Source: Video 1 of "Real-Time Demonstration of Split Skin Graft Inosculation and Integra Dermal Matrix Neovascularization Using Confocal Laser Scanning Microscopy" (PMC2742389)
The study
The authors use a noninvasive reflectance confocal microscope (VivaScope 1500) on a living 38-year-old man with major burns, to examine a split skin graft, the collagen-based matrix Integra, and normal skin, and to ask how each gets a circulation.

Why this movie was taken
It is the skin graft recording, made 4 days after a thick split-thickness sheet of his own skin was placed on the back of his left hand. There is no dye or label: grey levels are reflected 830 nm laser light, and structures of high refractive index, such as melanin, look bright. The single panel is a horizontal optical section, parallel to the skin surface. The authors aimed at rete pegs, described as dermal spikes that seem to puncture the epidermis, each rimmed by basal cells and centred on a knot of dermal capillaries. The printed banner gives laser power 14.2 mW and relative depth 309.37 µm. Video is captured at 15 to 25 frames per second; there is no clock or scale bar. The stated field is 500 × 500 µm, but its match to this 640 × 480 frame is unsure.

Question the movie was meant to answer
Is there any movement of blood cells within the graft at day 4, and if so, where and of what kind?

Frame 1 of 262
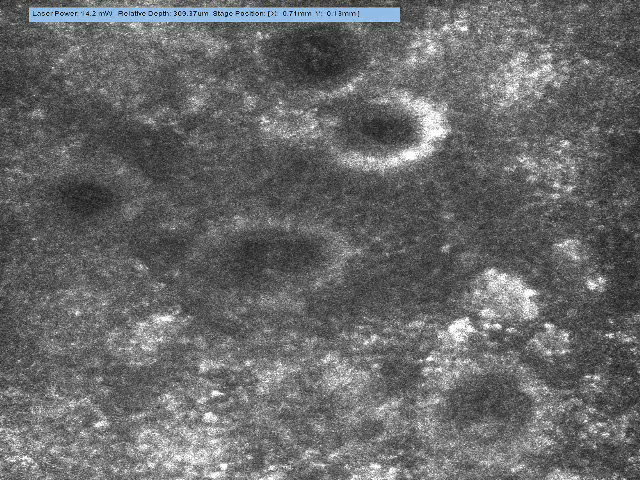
This is a living sheet of the patient's own skin, cut off from its blood supply four days ago and now relying on the wound bed beneath it. In intact skin, dermal papillae (the authors' "rete pegs") push up into the epidermis, each carrying a capillary loop that feeds the avascular keratinocytes by diffusion. From other work, a graft first survives by soaking up plasma-like fluid. Over the following days its old vessels join those of the bed, and new vessels grow in. Red cells can enter before through-flow is established, so the recording asks not only whether blood cells move, but whether they stream, oscillate or stall.

The section crosses several papillae, seen as oval, weakly reflecting cores of dermis set in epidermis. Basal keratinocytes, probably rich in melanin, form a strongly reflecting but uneven rim around one core; its neighbours have fainter rims, through less pigment or a different cutting level. The papillary architecture has therefore persisted, at least here. The irregular reflective clumps between papillae could be pigmented keratinocytes, inflammatory cells or debris. Faint grains lie within the uppermost core, but a still frame cannot identify them as blood cells or show whether this graft is perfused.

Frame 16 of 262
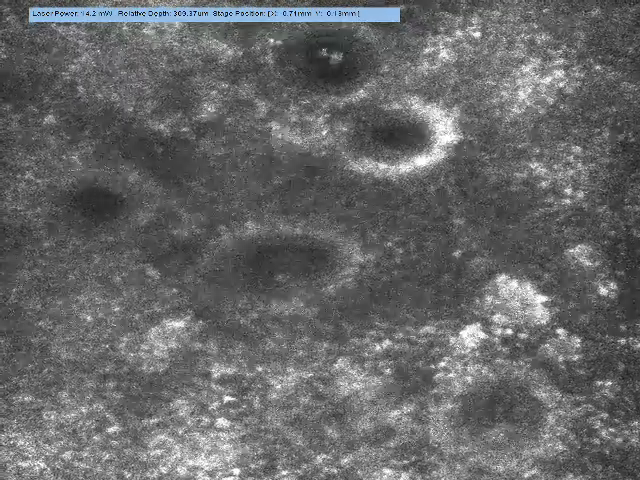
Blood cells are probably moving through the capillary loop of the uppermost papilla, the first sign in this recording that the graft may hold mobile blood. A small reflective body shows faintly in its core, is lost, returns brighter, is missing again, and is replaced by a brighter pair by the end. Each captured image is held for about three playback frames, so only six images cover this interval, about 0.2 to 0.35 seconds at the stated capture rate. That is too fast for cells crawling through dermis but easy for cells carried in plasma. The tissue also slides sideways as a unit, probably from hand movement. That cannot explain bodies appearing inside one core while its surroundings look unchanged, though a slight depth shift remains possible.

The brightly rimmed neighbour shows at most a brief, faint grain, and the other papillae show nothing convincing, so delivery may be patchy or their vessels may lie outside this plane. Red cells singly or in clumps, or leukocytes, could give these reflections. No path or direction can be followed yet, so through-flow and back-and-forth motion both remain open.

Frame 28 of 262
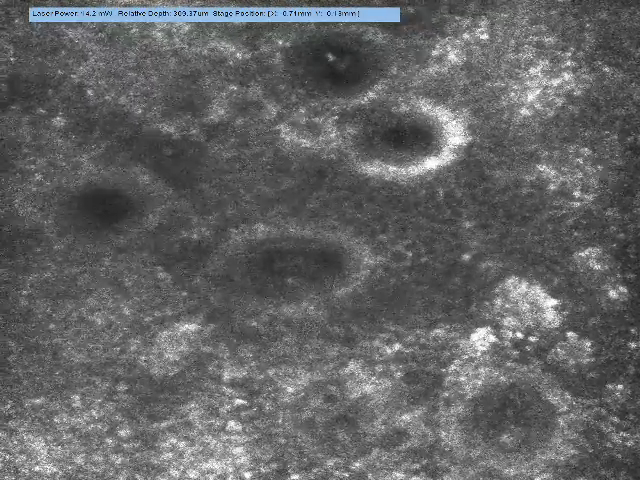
Blood cells probably continue to pass through the capillary loop of the uppermost papilla. The reflective pair there dims within one captured image, gives way to a small body in the core, and then to two bodies lying obliquely at the end. No body keeps its place from one captured image to the next, as expected if cells are carried singly or in small clumps in plasma. One group swinging in and out of the plane would also give this pattern, since no cell can be traced along the loop.

The plane has probably also shifted slightly in depth: the core of the leftmost papilla broadens and darkens, and the lower right papilla becomes better defined. That steady change does not readily explain a signal that fades and returns, though it could contribute. It may also explain a grain now visible in the lower right core, which is not yet evidence of flow. The strongly rimmed papilla still shows no convincing moving cells, so detectable movement remains confined to one loop.

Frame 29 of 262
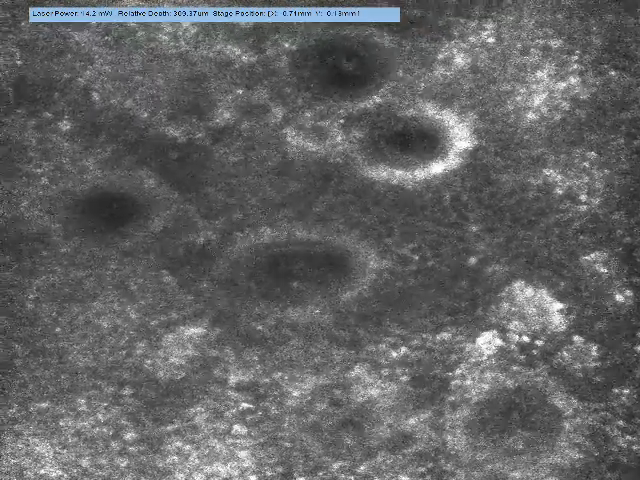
Blood cells in the capillary loop of the uppermost papilla have probably moved on again. Of the oblique pair, one body has gone and a single dimmer grain remains near the centre of the core, about where the other should lie once the tissue's shift is allowed for. This is one captured image to the next, roughly 40 to 70 milliseconds at the stated capture rate, which fits a cell carried out of the optical plane by plasma but not one crawling. One step cannot show which way it went, so through-flow and oscillation both remain possible.

The rest of the graft slides sideways together, probably with the hand. The reflective clumps between papillae keep their shapes and spacing, so they are fixed in the tissue rather than circulating. The grain in the lower right core has faded, but a small depth change or noise could do that. The strongly rimmed papilla still shows no moving cells.

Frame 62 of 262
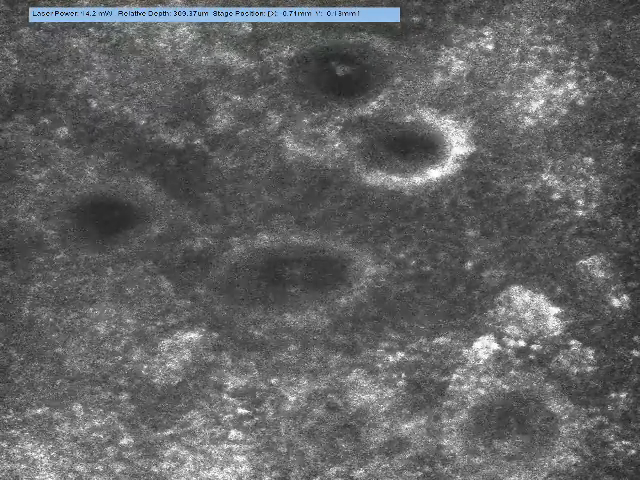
Blood cells are probably still moving through the uppermost papilla's capillary loop, and a second loop, in the faintly rimmed central papilla, now seems to carry them too. In the uppermost core a body brightens, the core empties, a rounder body shows deeper in it, an oblique pair follows and fades, a compact bright body flashes and vanishes, and a small clump is left, all within about 0.4 to 0.7 seconds at the stated capture rate. Almost every captured image differs, so cells are crossing the plane faster than they are sampled. A gap between images therefore need not be a pause.

In the central papilla, a faint grain gives way to a short elongated reflection, then to a grain nearer one side, then to little. This is weaker evidence, but it makes the earlier restriction to one loop too narrow. The strongly rimmed core holds a short oblique reflection for a single captured image, a first hint of a cell there. The surrounding tissue drifts together and keeps its pattern, so motion of the hand alone explains none of these signals. The lower right core's faint grains remain ambiguous, and net through-flow is unproven.

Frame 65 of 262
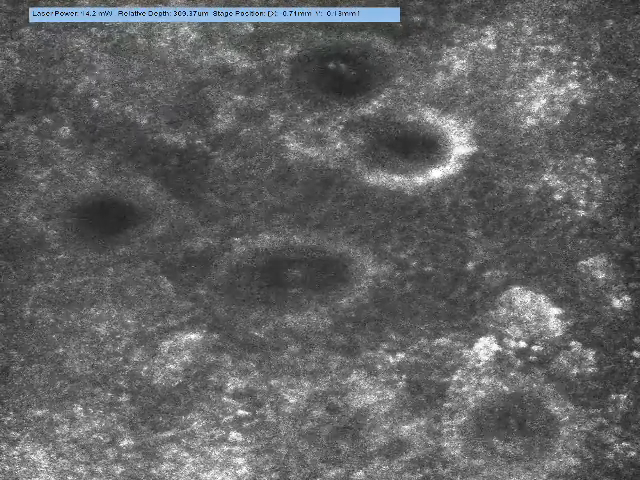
Blood cells in the uppermost papilla's loop have probably rearranged once. The small clump in its core gives way, from one captured image to the next, to two grains side by side with a weaker one farther along the arch. That took roughly 40 to 70 milliseconds at the stated capture rate. The surrounding graft barely moves and keeps its pattern, so hand motion does not easily explain the change, though a slight depth shift could.

The grains then stay in place only because the same captured image is held for the rest of this interval, so their persistence says nothing about slow or stalled cells. The grains could be cells strung along the curved top of the loop, or a clump that has come apart, but no cell can be matched between the two images.

The central papilla keeps a faint reflection in place, which adds no evidence of flow there. The strongly rimmed core shows no cells. Direction remains unresolved.

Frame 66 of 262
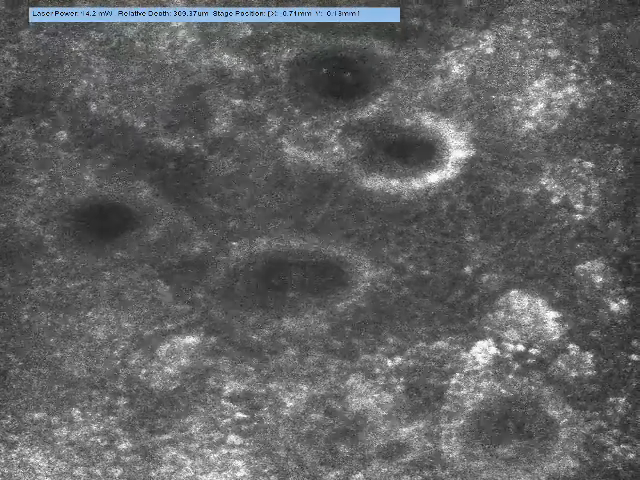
Blood cells in the uppermost papilla's capillary loop have probably moved on again over this single step, roughly 40 to 70 milliseconds at the stated capture rate. Once the drift of the graft is allowed for, the pair does not simply persist: the two remaining grains lie about twice as far apart as the pair did, one near each end of the arch, and both are dimmer. Cells carried along the loop in plasma would rearrange like this, as would new cells replacing the old, and a slight depth change could add to the dimming. Fixed reflectors in the core would have kept their spacing, as the clumps between papillae do.

In the central papilla, the faint reflection has largely faded. A cell moving on would do this, but the signal was too weak for its loss to count as flow. The strongly rimmed core still shows no cells. Because no grain can be matched between the two images, direction remains unresolved.

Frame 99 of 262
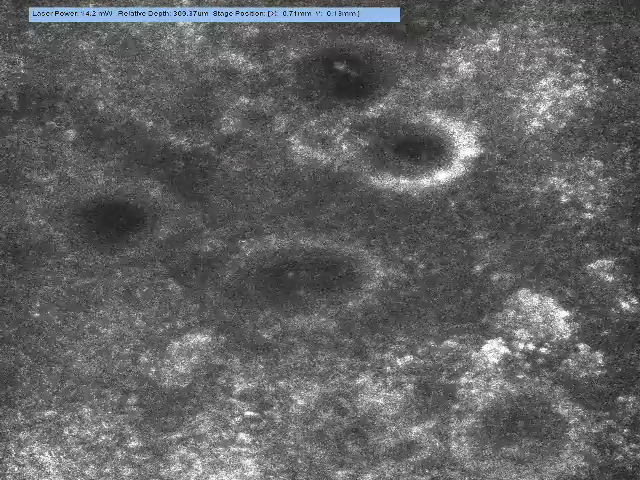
Blood cells are probably still passing through the uppermost papilla's capillary loop. The two grains give way to one brighter body, a fainter elongated form, another body, and then an almost empty core, before a new body and an elongated oblique reflection fill part of the arch, all within about 0.4 to 0.7 seconds at the stated capture rate. The elongated form could be a few cells in single file where the capillary lies in the plane, or a cell moving during the scan.

The central papilla now makes a better case for a second active loop. Grains toward one side of its core give way to a compact, brighter body clearly off to the opposite side, seen in one captured image only, then to almost nothing, while the graft's fixed clumps hold their spacing. The lower right core keeps a small central grain at the same place from image to image, so that grain is probably a fixed reflector. The strongly rimmed core shows no convincing cells. The coming and going may reflect uneven delivery or simply sampling of passing cells, and neither direction nor net through-flow is shown.

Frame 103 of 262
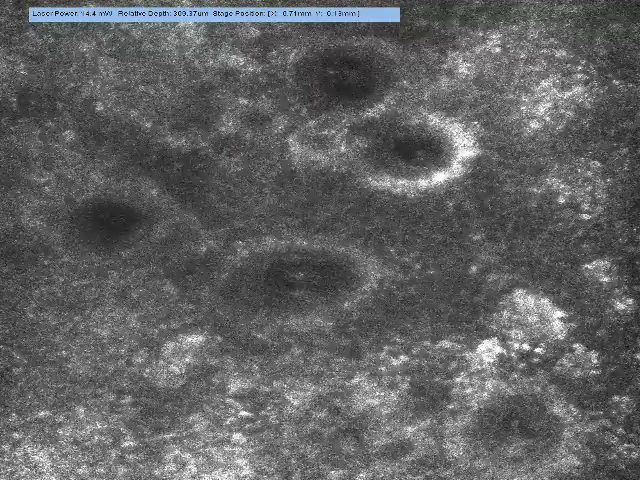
Blood cells have probably cleared the section of the uppermost papilla's capillary loop while others came into view in the central papilla. At the one change of captured image here, the elongated oblique reflection drops to a faint trace, as a string of cells leaving the plane would. At the same step a weak grain in the central core becomes a brighter reflection nearer mid-core. Opposite changes in two papillae suggest that each loop fills separately, strengthening the case for a second active loop. However, a small grain fixed between papillae also sharpens, so a slight depth shift may contribute.

The lower right core's central grain becomes a little clearer, and the strongly rimmed core shows at most one faint grain; neither establishes flow.

Before and after that step the same captured image is held, so nothing here bears on whether cells linger. Direction and through-flow remain unresolved.

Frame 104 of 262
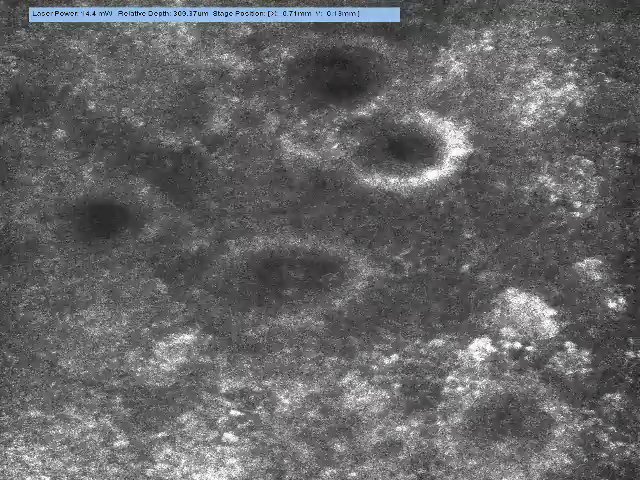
Blood cells have probably left the plane in the central papilla's capillary loop. The reflection in its core drops to a faint smudge from one captured image to the next, roughly 40 to 70 milliseconds at the stated capture rate, a plausible time for cells carried in plasma. The uppermost core has also lost nearly all of its remaining trace, so neither loop now shows a distinct cell. One such gap fits sparse delivery, or spaces between passing cells, and does not show that flow has stopped.

The evidence is weak: the weak grain in the lower right core and the one in the strongly rimmed core fade at the same step. Simultaneous loss in four papillae suggests that a slight depth change or smoothing of faint detail in this frame contributes, even though some fixed grains between papillae look sharper. The graft slides sideways together with its clumps keeping their spacing, as expected from hand movement. Direction and through-flow remain unresolved.

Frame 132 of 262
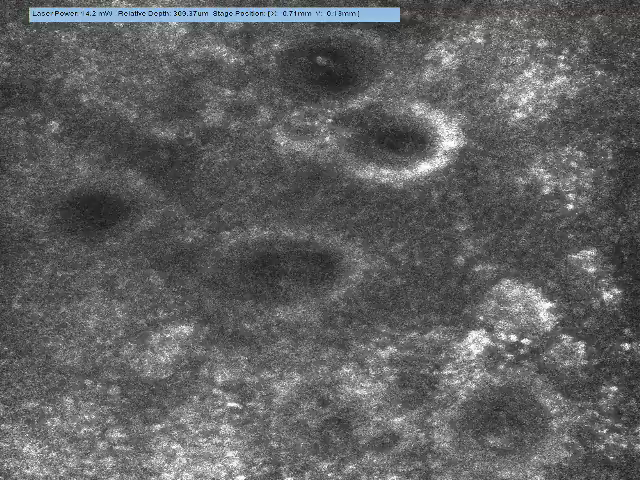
Blood cells have probably re-entered the uppermost papilla's capillary loop, so the gap I described last time was brief. Its core regains a faint grain, then a short row of grains along the arch, a brighter grain that fades, and finally a compact, brighter body off-centre, all within about 0.4 to 0.6 seconds at the stated capture rate. The central papilla fills too, with an elongated reflection that thins and is nearly gone by the end, just as the uppermost core brightens. That mismatch fits loops filling independently. The strongly rimmed core shows one grain near its inner edge, soon lost, at the spot where a faint one lay at the start of the recording. Two visits to one spot are suggestive, but too little to call flow.

The section has probably also moved slightly deeper relative to the skin: the leftmost and lower right cores broaden, and small dark centres emerge beside the strong rim and near the lower right papilla, probably papillary tips. A steady shift could alter which part of each loop is seen, but does not readily explain a signal that returns, fades and brightens again. Direction and through-flow remain unresolved.

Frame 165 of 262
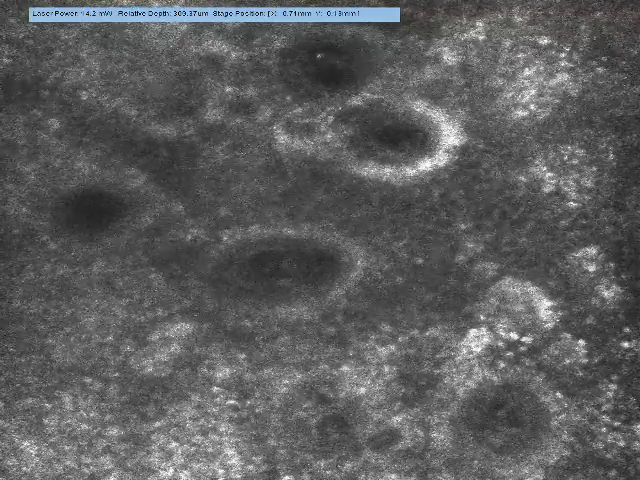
Blood cells are probably still crossing two capillary loops, and two more papillae now give brief signs of them. The central core gains a short elongated reflection, fades, shows a grain off-centre, then two separate grains side by side, and ends with one weak grain, all within about 0.4 to 0.7 seconds at the stated capture rate. The separate grains may be cells in the loop's two limbs, or two cells in one limb lying along the plane. In the uppermost core the compact body fades, a fainter pair passes, and a small bright grain returns near the original place, as expected if cells keep reusing one vessel.

The lower right core shows a small bright grain at one end of a curved band, then the band itself, then a compact bright body back at that same end, gone by the next captured image. A vessel curving through the plane would look like this, so a third active loop is likely. In the same image the strongly rimmed core regains the short oblique reflection it held once earlier, again for one image only. The surrounding clumps keep their spacing, while the central papilla's rim and the small papillary tips become clearer, so a slight depth shift contributes. Repeated return fits both successive cells and oscillation; net through-flow remains unproven.

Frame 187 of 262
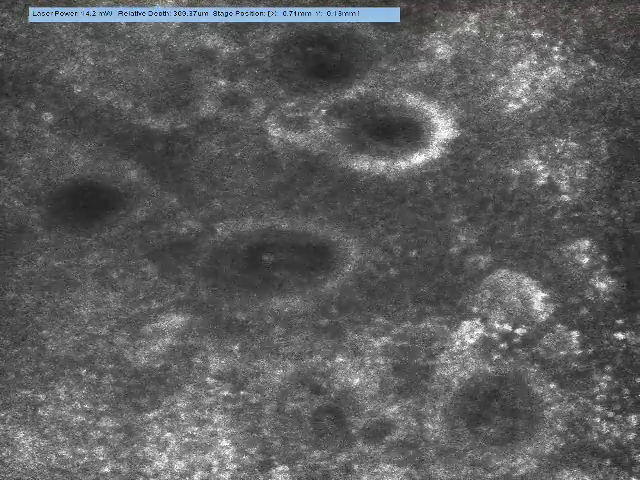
Blood cells probably keep crossing the same two capillary loops in brief passages, most seen in only one captured image. In the uppermost core the single bright grain gives way to a fainter trace, a pair, near-emptiness, a bright grain again, and ends as a weak smear, all within about 0.3 to 0.5 seconds at the stated capture rate. The central papilla first shows a grain on one side of mid-core, then stays faint while the uppermost grain returns, then gains a brighter grain on the other side as that grain fades. This again suits loops filling separately, and the change of side may mean a second limb or another point along the same vessel. At this sampling, cells streaming past with gaps between them would look much like stop-and-go flow.

The reflective clumps between papillae keep their shapes and spacing as the graft drifts, so hand motion alone does not explain these changes. The lower right core shows its curved band more clearly for one image and otherwise weak, changing grains. The strongly rimmed core shows no convincing cells. Direction and net through-flow remain unresolved.

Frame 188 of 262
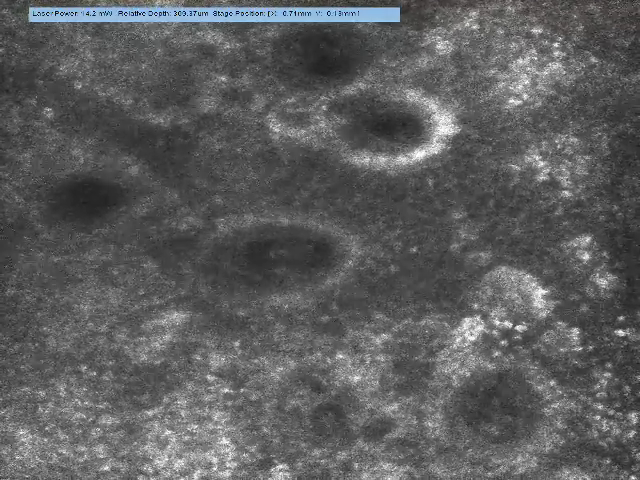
Blood cells in the central papilla's loop have probably moved on by about a cell's width within roughly 40 to 70 milliseconds, at the stated capture rate. The bright grain in its core is gone, and a fainter, more spread reflection lies slightly nearer mid-core, offset from where the graft's drift alone would have carried the grain. One cell sliding along the vessel would look like this, but so would one cell leaving the plane as another enters, or flicker in a weak signal. A single step therefore gives no direction.

In the uppermost core the weak smear has nearly vanished, extending the ebb that ended the last burst. The strongly rimmed core remains empty and the lower right core shows only faint grains. The rims and fixed clumps move together, a little unevenly because the hand shifts during the scan. Net through-flow remains unproven.

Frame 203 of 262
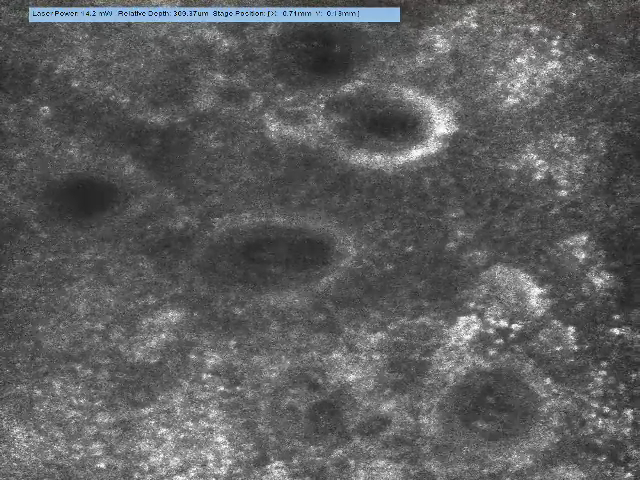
Another group of blood cells has probably crossed the uppermost papilla's capillary loop, within about 0.2 to 0.3 seconds at the stated capture rate. Its nearly empty core gains a bright, elongated curved reflection, then a rounder body lower in the core with fainter grains above, then a close pair that fades to a trace. The curved form fits cells in file where the vessel bends through the plane. The rounder body lies where a similar one showed early in the recording, so it may mark another limb of the same loop, but the shift in position does not track one cell or give a direction.

The central papilla carries weaker, changing reflections and is also almost empty at the end. This shared ebb slightly tempers my case for loops filling separately, but two loops will often be empty together by chance.

Fixed clumps keep their pattern, so hand motion alone is insufficient. The lower right core keeps faint grains, possibly fixed reflectors, and the strongly rimmed core shows no convincing cells. Net through-flow remains unproven.

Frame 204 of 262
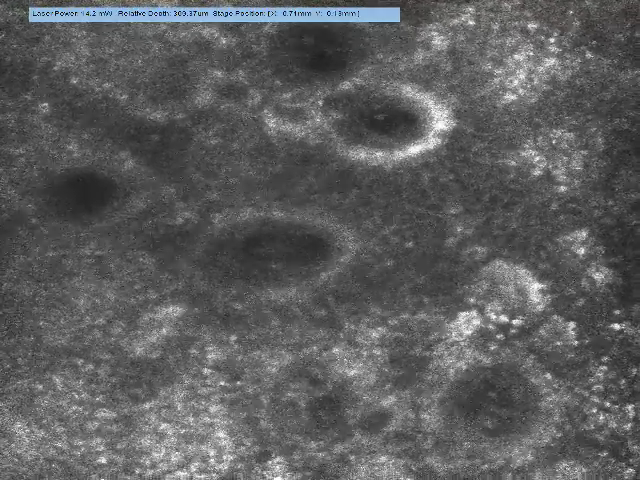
A blood cell has probably entered the capillary loop of the strongly rimmed papilla again. A short reflective grain appears near the middle of its dark core from one captured image to the next, roughly 40 to 70 milliseconds at the stated capture rate. It lies at the same place, and with much the same oblique form, as two single-image reflections earlier in the recording. Random flicker would not keep choosing one spot, so a capillary segment visited by occasional cells is the better reading. The rim keeps its shape and shifts with the rest of the graft, so hand motion alone does not explain the grain, though a slight depth change could contribute.

The uppermost core stays almost empty, and the central core carries only a faint smear. The lower right core's grains also dim, but this frame smooths weak detail, so their loss means little. Direction and net through-flow remain unresolved.

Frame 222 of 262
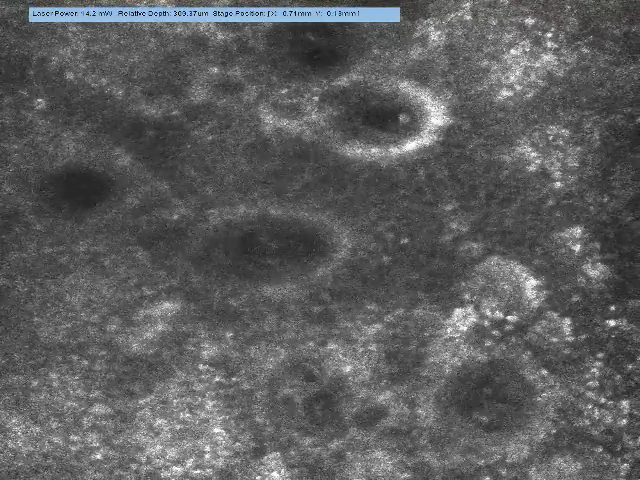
Blood cells now probably reach four capillary loops. The strongly rimmed papilla loses its mid-core grain and stays empty, then gains a compact, much brighter body close to the rim at the end of the interval. This makes flicker unlikely and strengthens the case for an active loop there.

The central core shows a brief bright pair, then little. Later, bright rounded bodies appear together in the uppermost and lower right cores, in one captured image, and are gone in the next, all within about 0.2 to 0.35 seconds at the stated capture rate. Each lies where a body passed earlier in the recording, so both vessels are being reused. The lower right body is set apart from that core's small central grain, which stays put and is probably a fixed reflector.

The rims and fixed clumps keep their pattern, so hand motion or a depth shift is a poor explanation. The rounded bodies could be leukocytes or small red-cell clumps. No cell can be followed along a vessel, so direction and net through-flow remain unproven.

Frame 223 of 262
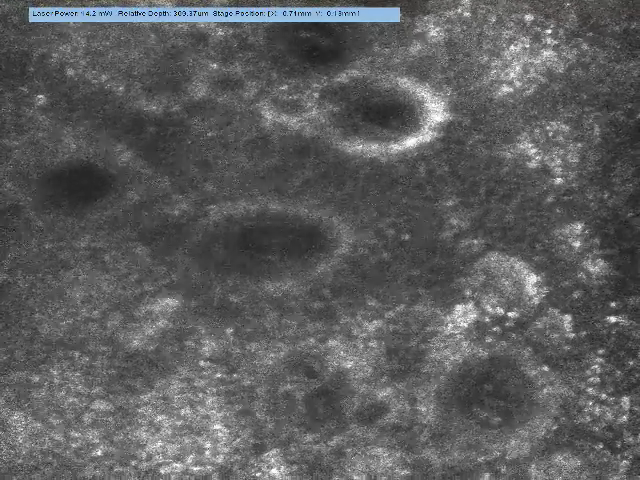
A blood cell, or a small clump of cells, has probably left the optical plane in the strongly rimmed papilla's capillary loop. The compact body near its rim was present in only one captured image and is gone in the next, roughly 40 to 70 milliseconds at the stated capture rate, leaving the core evenly dark. That suits a particle carried in plasma and is too fast for a leukocyte crawling out of the plane. The basal-cell rim keeps its form as the graft drifts, and a similarly small grain fixed between papillae survives. Hand motion or this frame's smoothing is therefore a weaker explanation, though a slight depth change remains possible. Arrival and rapid loss strengthen the case for mobile cells in this loop.

The central core loses its faint grain, and the lower right core's weak reflections rearrange slightly, but both changes are near the noise. The uppermost core stays almost empty. A disappearance gives no direction, so oscillation and net through-flow both remain possible.

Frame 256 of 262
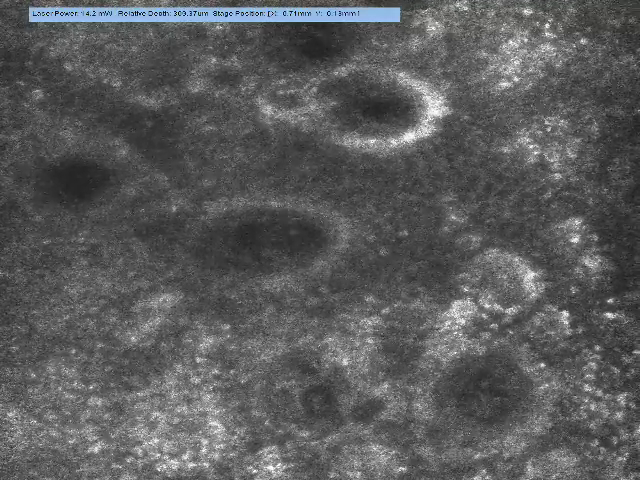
Blood cells probably still pass through the uppermost, central and lower right papillae's loops, while the strongly rimmed one falls quiet. Over about 0.4 to 0.7 seconds at the stated capture rate, the uppermost core gains a small reflective body past mid-interval, then returns to a faint trace. The central core shows a weak elongated reflection, then little, and ends with a faint grain off-centre.

The clearest event is in the lower right core. A diffuse reflection brightens in its curved band, becomes a distinct, elongated double body in the next captured image, and is gone in the one after. It lies where rounded bodies passed before, so this vessel is being reused, and the double form could be two cells in file.

The strongly rimmed core stays essentially dark, so cells reach it only occasionally. A small papillary tip nearby now has a clearer dark ring around a reflective centre, perhaps its capillary, though a slight depth shift could reveal that. The fixed clumps drift together with the hand. Direction and net through-flow remain unproven.

